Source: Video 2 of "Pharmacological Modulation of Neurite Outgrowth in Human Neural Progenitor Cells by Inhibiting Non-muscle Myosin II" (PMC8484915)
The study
The authors differentiate human pluripotent stem cells into neural progenitor cells (NPCs), film them on different surface coatings with a high-content microscope, and test how inhibitors of non-muscle myosin II and of related kinases affect their projections, which the paper calls neurites.

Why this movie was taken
It is the drug-treated partner of a vehicle (DMSO) control movie. NPCs stably express eGFP (green), which fills the cell body and thin projections; it is a shape marker, not an activity sensor. The caption says the cells received 10 µM para-nitroblebbistatin, a derivative of the myosin II inhibitor blebbistatin; the main text cites this video for blebbistatin itself, so the exact compound is slightly unsure. Compounds were added about 2 h after seeding, probably on poly-ornithine/laminin. Single panel, widefield fluorescence, 10x objective, one image every 15 min for 4 h (17 frames). No clock or scale bar. The NPC line (iPSC- or HUES9-derived) is not stated for this movie.

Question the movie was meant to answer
How do the shape and projections of NPCs behave over 4 h with a myosin II inhibitor present?

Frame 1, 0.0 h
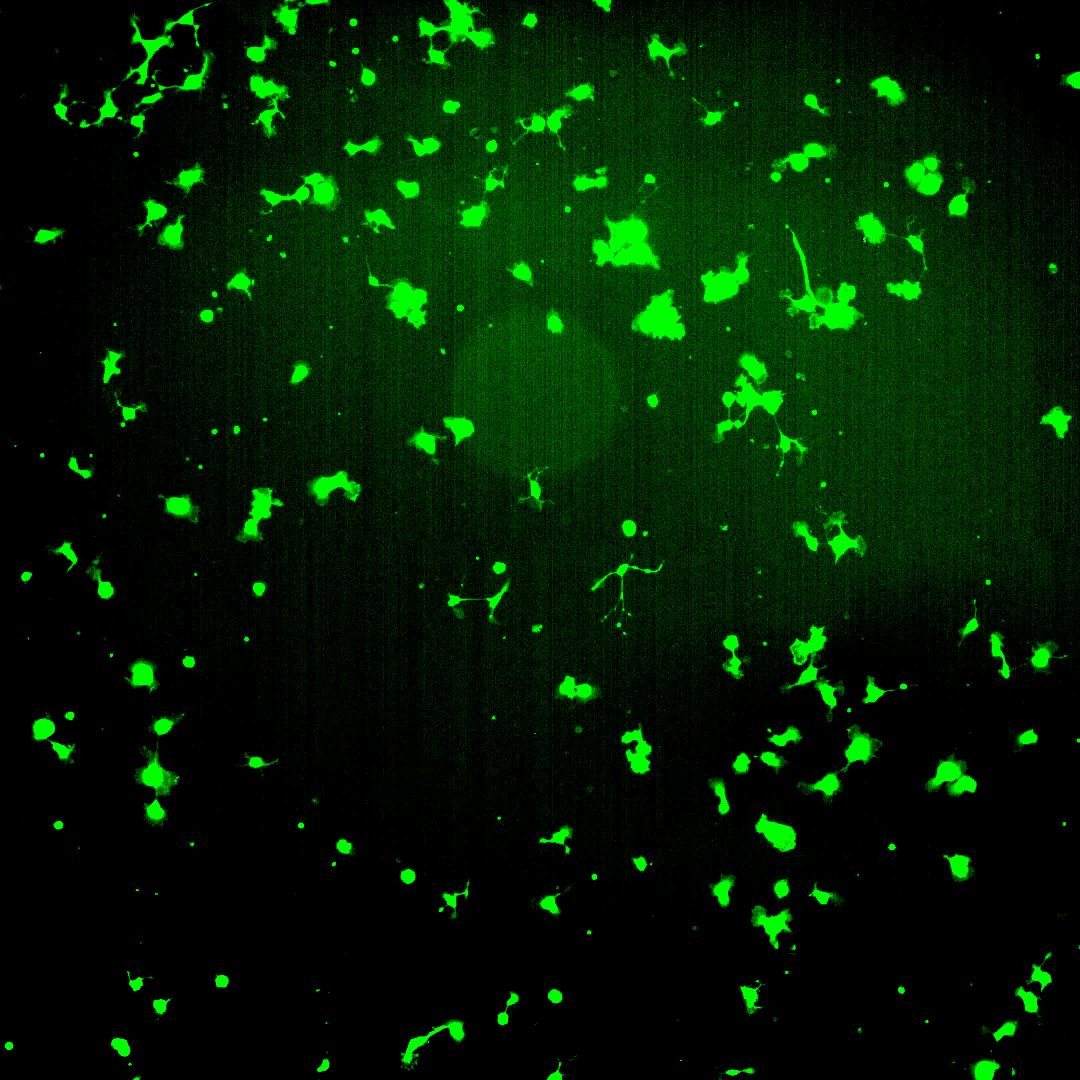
These neural progenitors are early in attaching to and spreading on their coating, and the experiment asks what they do when their main contractile motor is blocked. On laminin, integrins normally anchor the cell while actin polymerisation pushes out lamellipodia and filopodia, and microtubules extend into and stabilise longer processes. Non-muscle myosin II works against this protrusion: it tensions the cortex, helps drive actin rearward and pulls weakly anchored projections back, but it also helps adhesions mature and the cell rear retract. Blebbistatin-type inhibitors hold myosin II in a weakly actin-bound state, so tension should fall while actin assembly continues.

The population is still mixed. Some cells remain round and compact, many carry short points or thin, faint eGFP-filled skirts that are probably lamellae, and others sit in tight clusters, perhaps from incomplete dissociation or cell–cell adhesion. A minority already have slender processes, including a small-bodied cell with several long, branching arms and a cluster with one long, unbranched projection. These could reflect an early drug effect, since blebbistatin can act within minutes, or ordinary variation in spreading; one frame, without the exact delay after addition, cannot separate them.

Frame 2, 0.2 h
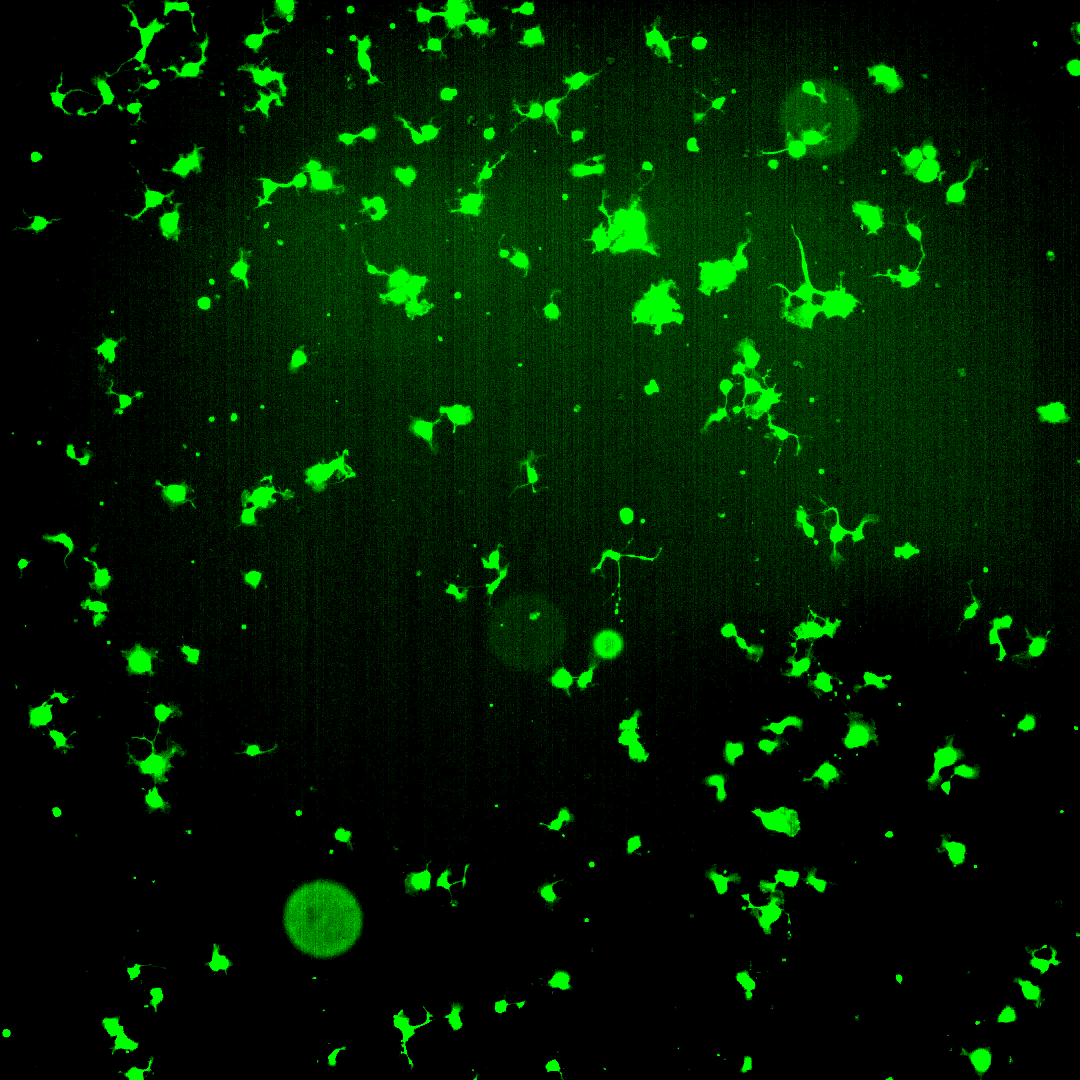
Within one 15 min interval the progenitors are spreading and reshaping, so their protrusive machinery is clearly working. Several compact cells put out lamellae or points: one round cell beside a small, armed neighbour now has a broad, uneven skirt, while another round cell has not changed. Elsewhere, cells that had diffuse skirts now show narrower arms, and one formerly adjoining pair has moved apart, still joined by a thin bridge.

Actin polymerisation is probably driving the new edges. With less myosin tension, parts of a lamella may withdraw unevenly and leave attached strands behind as arms, though ordinary spreading on laminin could look similar. Remodelling also runs backwards: the branched cell keeps its long arms, but one shortens and the fine terminal branches of another are reduced to a beaded strand. Retraction therefore still occurs, perhaps through residual myosin activity, lost adhesion or actin disassembly. The large blurred discs are probably floating, out-of-focus cells, not giant spread ones.

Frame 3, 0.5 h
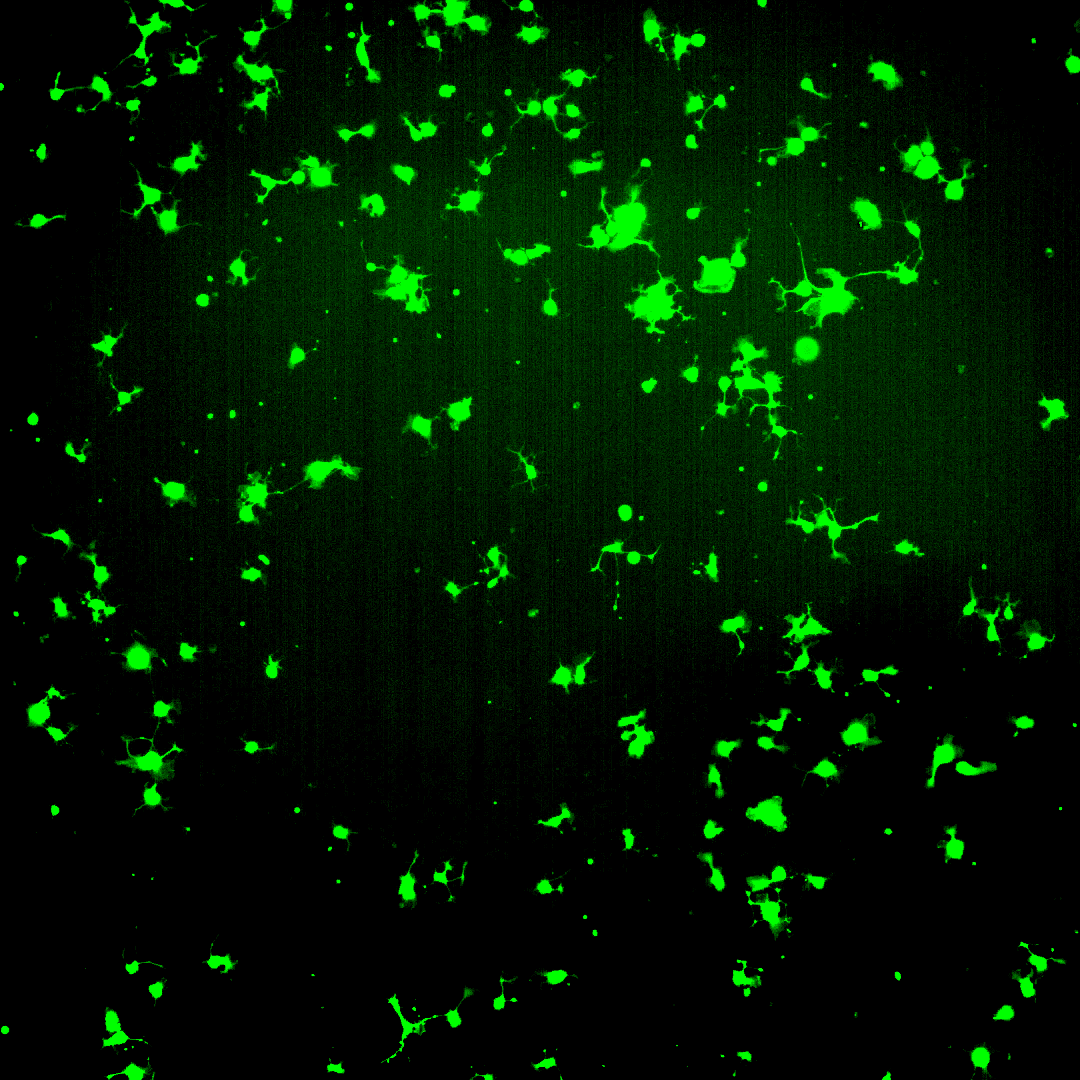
The progenitors are now converting broad edges into discrete processes, and several of these span the gaps to neighbours. One compact cell with a diffuse skirt has become elongated, with a single long process. Thin eGFP-filled strands now connect two of the large clusters, and another runs from the cluster with the long projection to a neighbouring cell. Near the bottom of the field, a branched cell has lengthened its arms, one reaching close to the next cell. Actin-driven extension with weakened rearward pull is a probable cause, with microtubules perhaps stabilising the new shafts, but this movie alone cannot separate that from normal outgrowth. Contact between cells need not mean fusion or signalling.

Loss continues too: long curved processes among the upper-left cells have shortened or rearranged. The small branched cell's beaded strand persists, so it is still anchored rather than fully withdrawn. The earlier blurred discs are gone and a smaller one has appeared beside the cluster with the long projection, which supports floating cells passing over. A round cell now lies against one of the small branched cell's arms, probably newly settled.

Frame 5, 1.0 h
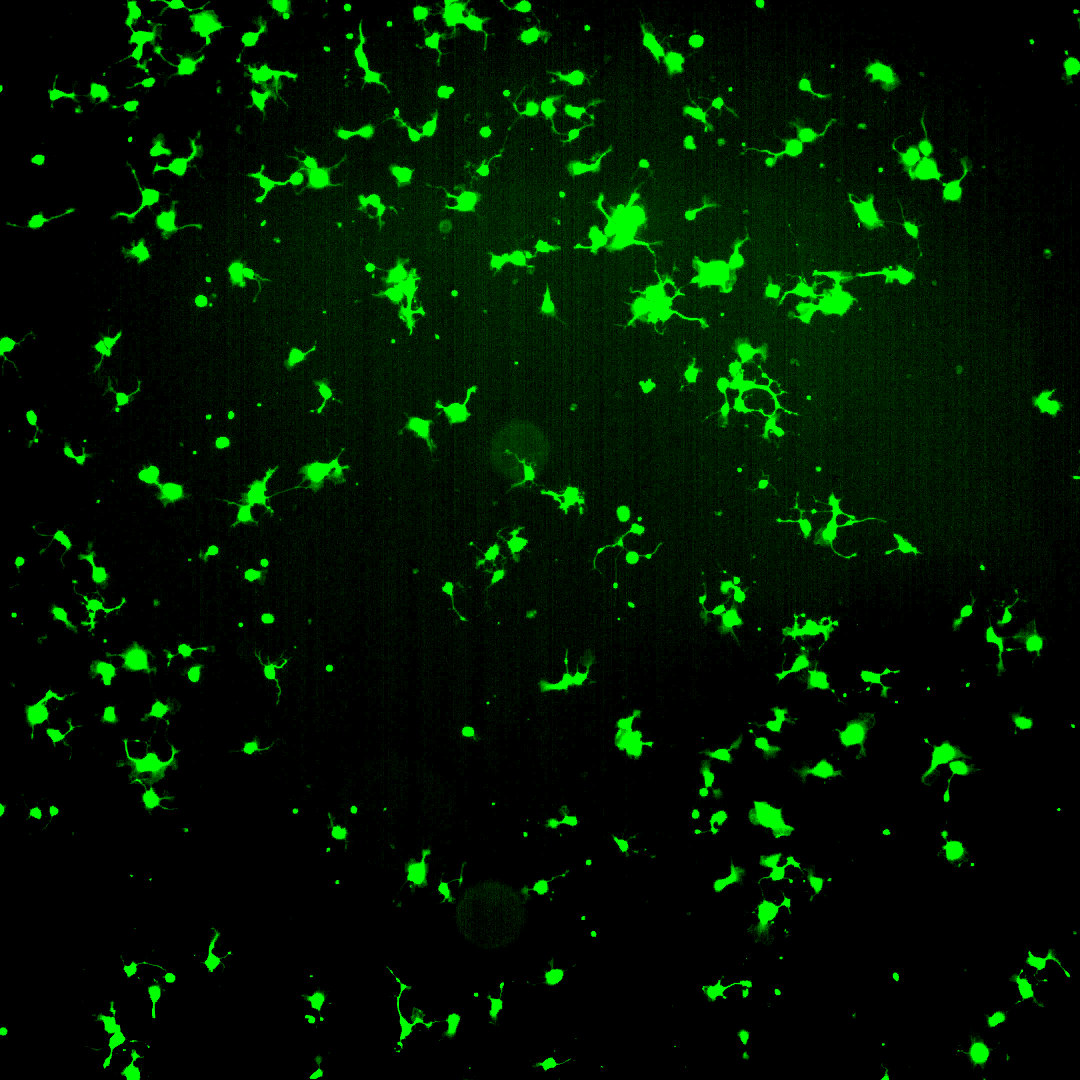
The progenitors keep attaching and sending out processes while the inhibitor is present. The clearest case is a newly arrived cell beside the small-bodied, branched cell near the middle of the field. It first appeared compact with a faint skirt, and 15 min later it is irregular and many-pointed. Attachment and the first protrusions can therefore be rapid under treatment, probably through integrin adhesion and actin assembly, which do not need full myosin II tension. Other cells have also settled, so the population's ages on the coating differ.

Established shapes remain unstable. One cluster has rearranged its arms into a thin arch around a cell-free gap, and a nearby cell has drawn out a single tail. Meanwhile, the long free projection of another cluster is reduced to a faint trace, while its link to a neighbour persists. Contact or adhesion may preserve that link. Withdrawal evidently still works, so the drug has not frozen turnover; whether it slows it needs the control.

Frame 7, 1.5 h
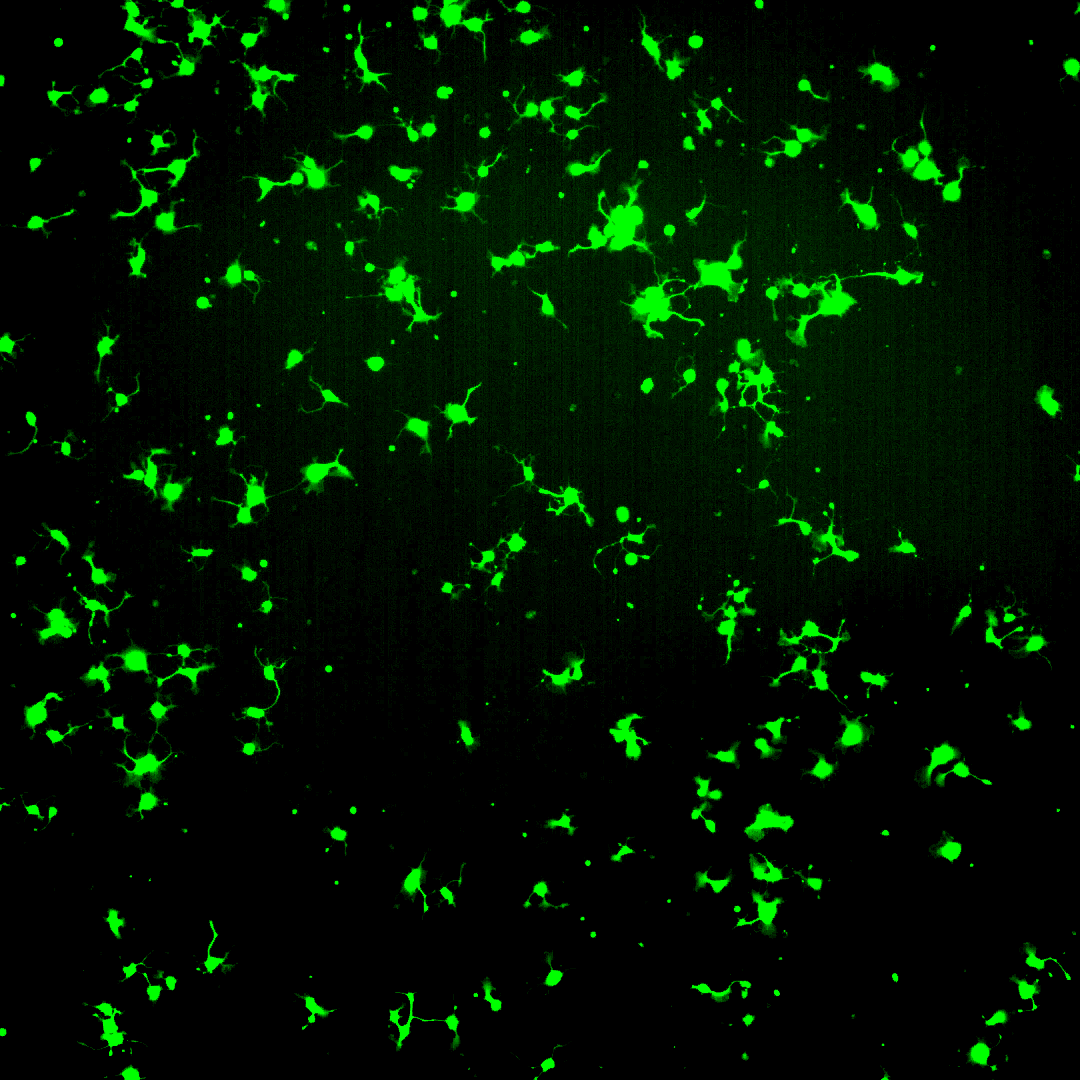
The progenitors keep exchanging one shape for another, without one stable form taking over. The compact, isolated cell in the sparse middle of the lower field shows how fast spreading can be: it puts out a one-sided faint lamella within 15 min, then elongates with a fan at each end. Nearby, two adjoining cells with two long upright arms between them go the other way, the arms shortening as broad faint fans form. Arms and lamellae are therefore interconvertible here, probably as actin assembly shifts between sites; the earlier skirt-to-arm trend was not one-way.

Some processes gain reach: on the left, a cell extends a long curved arm to a newly visible neighbour. Yet another cell loses its trailing process over 30 min, a branched cell withdraws its longest arm, and the clustered cells' arch collapses into a tangled network. Such losses need not require strong myosin II contraction; residual motor activity, detachment or cytoskeletal disassembly could suffice.

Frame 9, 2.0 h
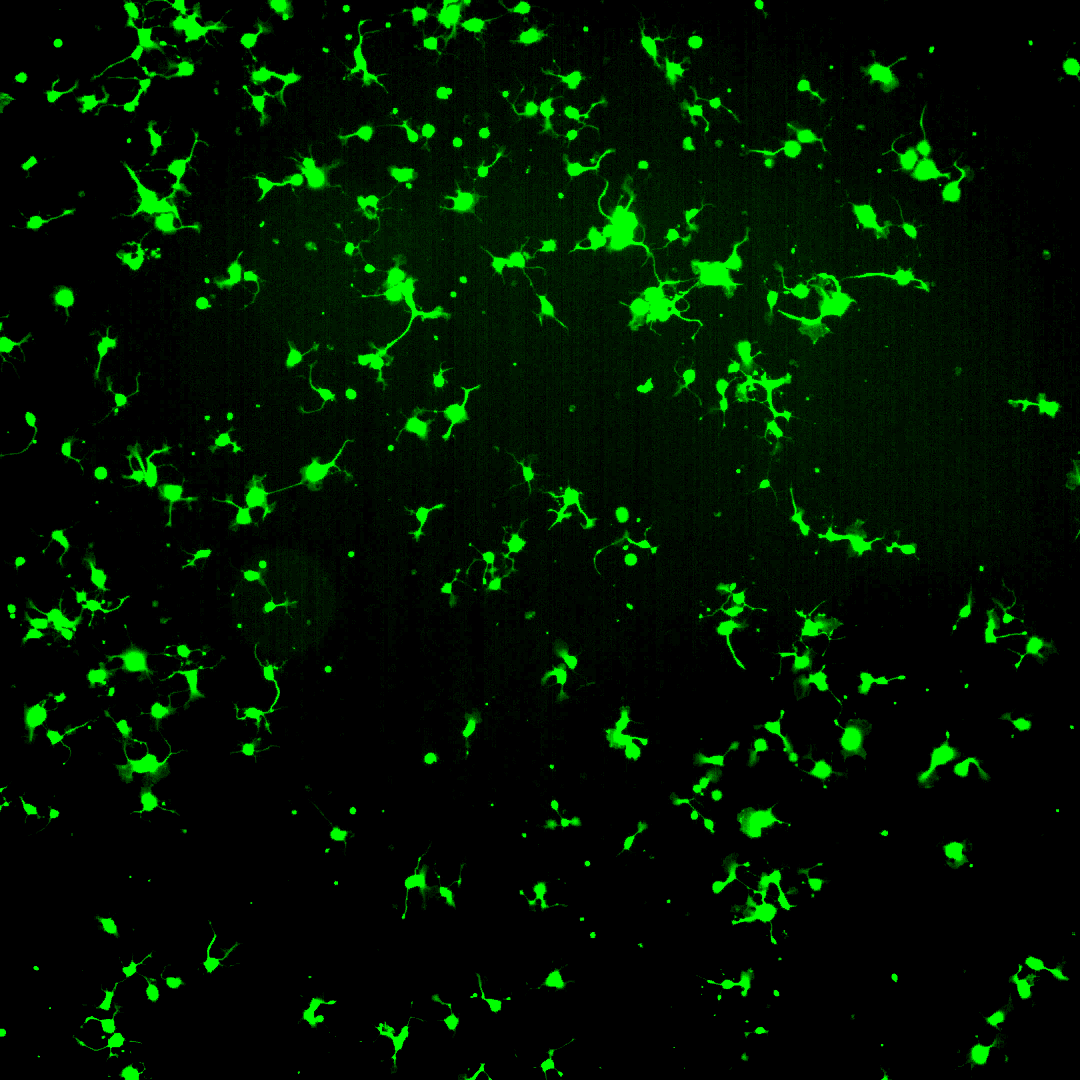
Progenitors under the inhibitor are still building substantial processes and linking to neighbours, often within one 15 min interval. In the mid-upper left, a round cell below a cluster spreads into an irregular shape, then a thick process connects it to the cluster. A cluster in the lower right half first loses its downward projection, then sends out a longer, curved one. Several branched cells near the middle right realign into a connected chain. A newly settled cell is round when first seen and has three arms 15 min later, while another new arrival stays round, so readiness to spread differs between cells.

Dismantling can be equally fast: the bridge between two cells near the bottom is lost, and one of them becomes compact before growing arms with a fan. Meanwhile most bodies stay put. Cells with arms shift by a median of about a tenth of a round cell's width per 15 min, against about 40% in the companion vehicle movie. Most new strands here therefore come from growing processes, not from bodies walking apart. Weak body movement fits loss of myosin II force: in migrating olfactory interneurons, blebbistatin slows translocation of the cell body (PMC11790904).

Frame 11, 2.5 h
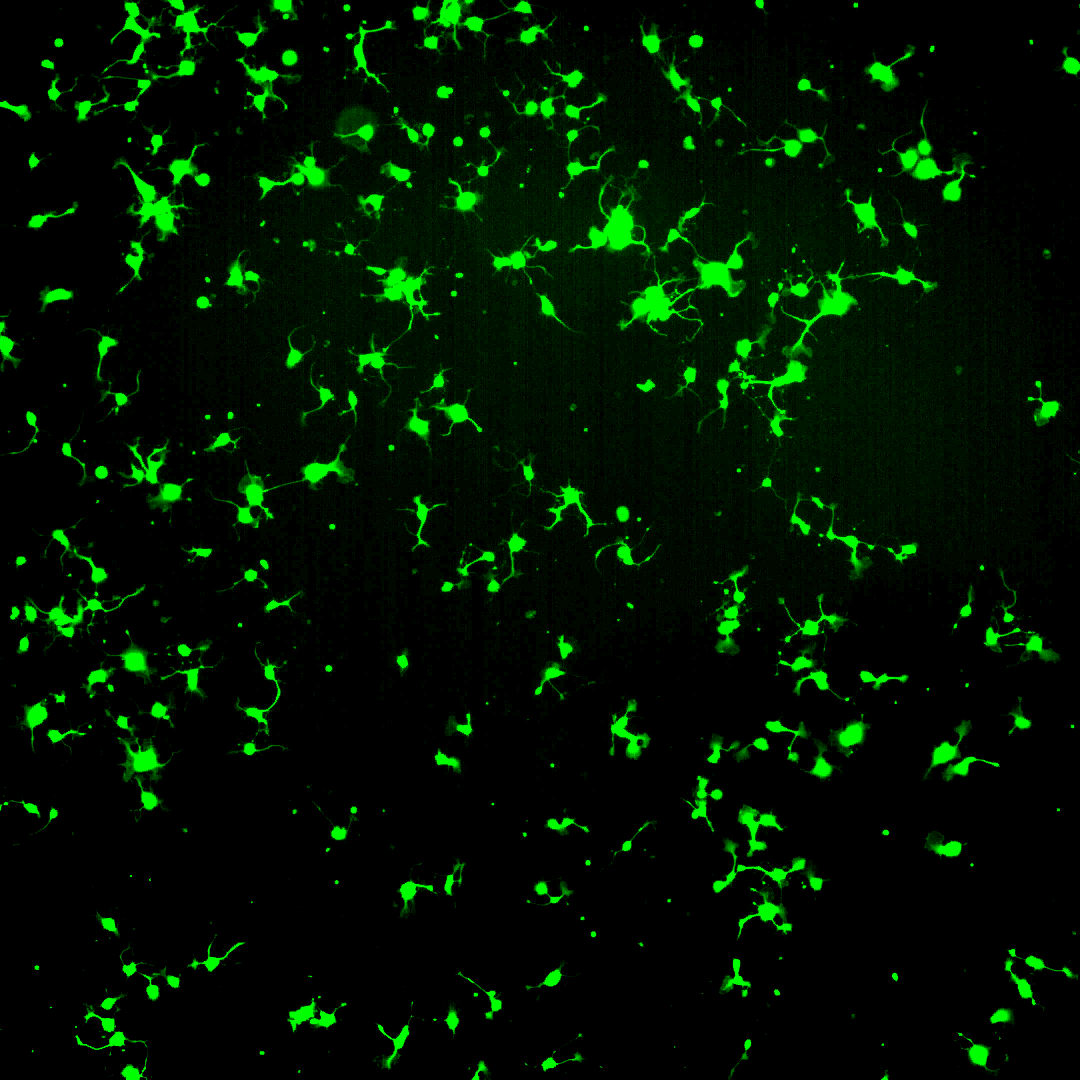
The progenitors are opening up broad or compact shapes into arms, still without making those arms permanent. In the lower right half, a broadly spread cell or tight group becomes lobed and then splays into thick arms, while the cluster just below loosens into separate bodies joined by a long arched process. The large right-hand cluster first narrows a broad edge into a forked projection, then lengthens it into a thick arm ending in a fan. Actin assembly is probably concentrating at a few adherent tips while the lamella between them withdraws; low cortical tension may make this easier.

Links stay provisional. The thick process seen earlier in the mid-upper left thins to a faint strand, and the middle-right chain loosens into branched cells. A cluster's newly grown downward projection is gone within 15 min, later replaced by a fan. Meanwhile, a round cell in the sparse lower middle elongates and then turns irregular, so late spreading continues under the inhibitor.

